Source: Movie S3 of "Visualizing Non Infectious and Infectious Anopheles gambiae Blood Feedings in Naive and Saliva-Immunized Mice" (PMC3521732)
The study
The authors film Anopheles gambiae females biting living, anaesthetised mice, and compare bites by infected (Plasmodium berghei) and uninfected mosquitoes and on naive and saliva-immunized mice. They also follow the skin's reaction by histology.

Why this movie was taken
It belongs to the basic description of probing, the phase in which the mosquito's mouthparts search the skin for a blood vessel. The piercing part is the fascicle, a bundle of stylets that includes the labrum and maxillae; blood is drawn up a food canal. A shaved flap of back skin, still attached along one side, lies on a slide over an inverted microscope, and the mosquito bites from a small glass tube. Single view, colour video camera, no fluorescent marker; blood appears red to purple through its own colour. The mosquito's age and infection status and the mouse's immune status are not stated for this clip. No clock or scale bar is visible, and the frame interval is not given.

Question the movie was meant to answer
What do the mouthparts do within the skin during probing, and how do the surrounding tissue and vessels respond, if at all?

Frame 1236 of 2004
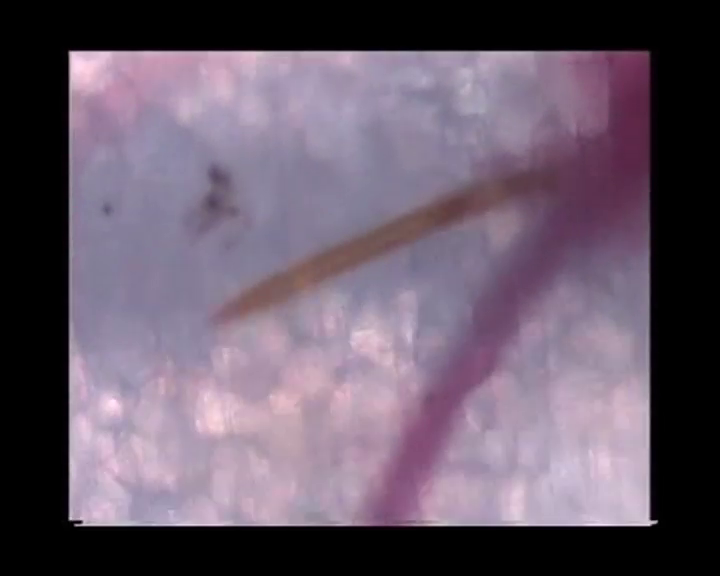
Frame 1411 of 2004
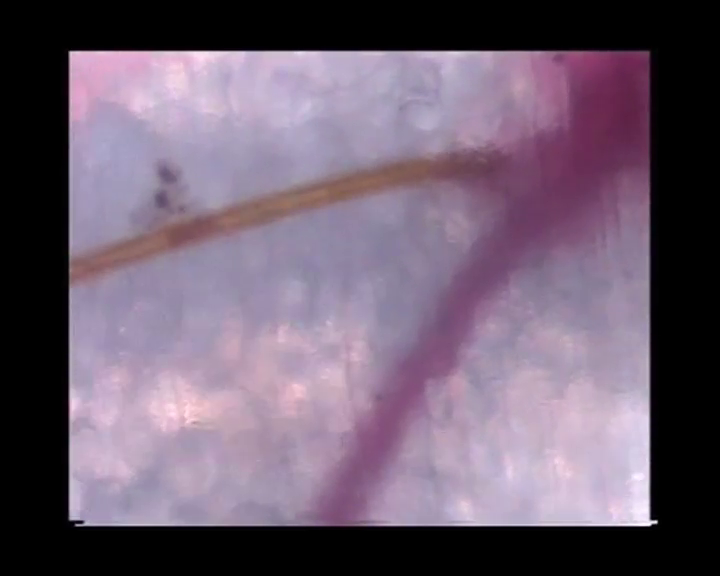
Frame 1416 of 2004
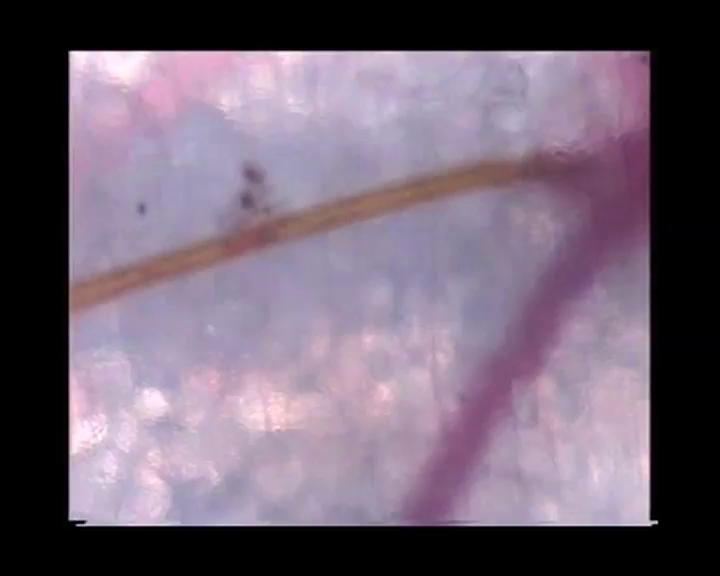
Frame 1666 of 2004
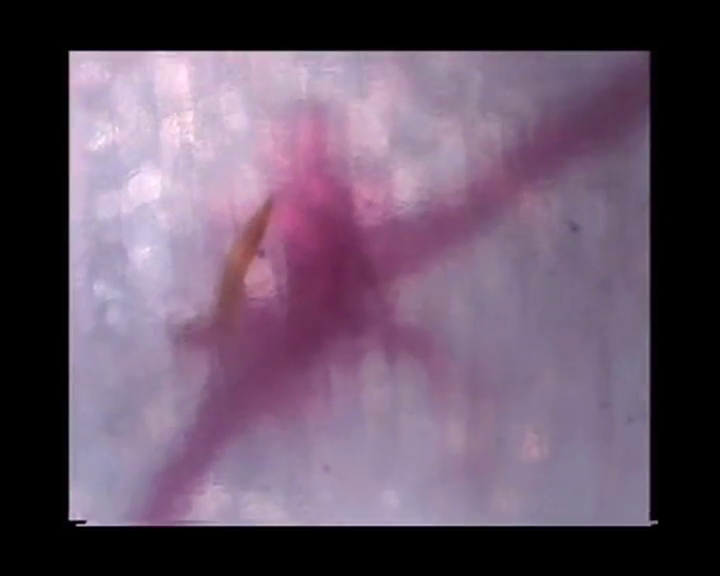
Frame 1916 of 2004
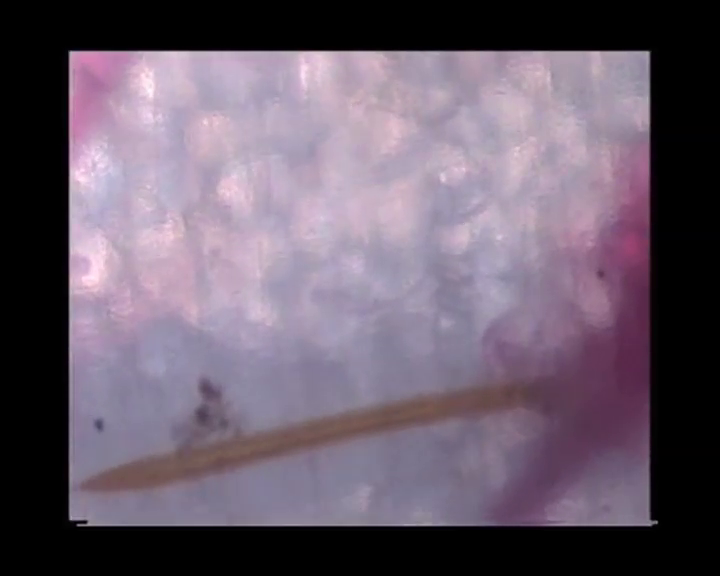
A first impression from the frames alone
A red segment on the shaft shifts relative to the tip and is absent from the last long reach, suggesting a mobile blood slug rather than a cuticle mark. Seen: a reddish segment rides on the shaft in the first long reach (1201-1236) and in the second (1372-1416), where it moves tipward with the advance. The notes record that the red segment seen at withdrawal lay about twice as far behind the tip. In the last reach (1886-1943) a comparable or greater length of shaft is exposed, yet it looks evenly yellow-brown with no such segment. A fixed mark should reappear. Established: the labrum encloses the food canal, and suction would carry blood from tip toward head. Inference: a small trapped plug of blood may have been drawn headward while the tip was out of view, then cleared. That would be a brief sampling sip between searches, which nothing else in the movie shows. A confound is the ragged brown tissue patch beside the specks, which overlaps the shaft from about 1429 and must not be taken for the segment.

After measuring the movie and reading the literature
Sucked-up blood plug shifts along mosquito's mouthparts
While one mosquito searched the skin, a short plug of what is very probably blood, most likely inside its feeding tube, was found about twice as far from the tip at one withdrawal as before; the authors already reported red cells in the tube in this movie.

What could not be tested comes first. The moment when the red segment shifted was not seen, because the tip was outside the picture; following the shaft by its texture failed its own control. One view cannot show whether the material is in the food canal or on the fascicle. All results concern one mosquito, one segment and one shift.

The observation itself holds. A short red segment rides on the yellow-brown shaft. It is present at 235-270 px behind the tip in 7 of 7 frames of the first reach and 4 of 4 of the second, and absent there in 2 of 2 withdrawal frames and 9 of 9 of the last reach, which are equally sharp. Its distance is 238-251 px in five frames of reach 1 and 261 px in reach 2. At withdrawal it lies at least about 490-510 px behind a tip that is at or beyond the picture edge. With the tip in view at 1577 an automatic search gave only a weak candidate at 458 px, which would make the shift nearer 200 px.

The colour fits blood: added absorption is highest in green in 15 of 15 frames, as in the vessel, whereas the shaft is highest in blue. A few frames are bluer than the vessel. Red is strongest near the shaft centre, as for a filled canal, but blur could centre a smear too. I favour a plug in the food canal (about 80%) over outside blood dragged by friction (about 14%). The segment lingers near a brown tissue patch during the hold, which favours the rival somewhat and makes positions uncertain in about 1440-1550.

The first reading overreaches on clearance. The last reach exposes about 400-430 px of shaft, so a plug at 510 px would be hidden.

Four other movies gave no repeat (0 of 4), but only S2 was a fair test. 

The source paper already says of this movie that red blood cells were visualized in the food canal, that the insect sucked up some blood and continued probing. Figures 1-3 show no such plug. Studies of drinking mosquitoes describe intake, ejection and isolated pump bursts, any of which might move a plug; none was tested here. What is left as new is a single measured change of position. It is a sound but small addition, and scores low.

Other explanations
1) Blood on the outside of the fascicle or between stylets, slid back by friction: about 14%. For: it lingers near the tissue patch. Against: centred profile, similar length, same distance before and after one withdrawal. Not excluded. 2) Fixed cuticle mark: about 2%; absent at its old place in 11 of 11 frames (2 withdrawal, 9 last reach), and the colour is blood-like. 3) Two marks near 250 and 510 px: about 2%; the nearer should appear about 255 px tipward of the segment in 1501-1549 and at 250 px in 1581-1585, and does not. Caveat: the tipward end of the shaft is paler in 1501-1549. 4) Sliding stylets: about 1%; the shift is many shaft widths. 5) Overlying tissue: about 1%; it moves against the specks, though the patch confuses positions in about 1440-1550. 6) Defocus in the last reach: rejected by sharpness.

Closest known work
PMC3521732 (source, opened) is nearest: same movie, red cells in the food canal, blood sucked up, probing continued. What is left is only the measurement that one plug kept its distance over two reaches and then lay about twice as far back. PMC4738329 (passages opened): intake and ejection stages in Aedes togoi and Anopheles sinensis food canals; sugar drinking, not probing. PMC5861067 (passages opened): isolated burst-mode pump strokes and air in the proboscis; a possible mechanism, not blood in skin. PMC13568499 (abstract only): sand fly intravital feeding.

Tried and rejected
Shaft-texture tracking failed its visible-tip control. High-pass kymographs showed mainly tissue-fixed texture. The automatic picker chose the blood margin or tip in several frames (1233, 1417, 1421, 1473-1481), so distances come from hand-located segments with the fitted tip. The first vessel sample was misplaced and was redone. Large frame differences occur at stage moves, so positions were referred to specks and tip. Clearance of the plug was considered and dropped: the last reach does not expose enough shaft.

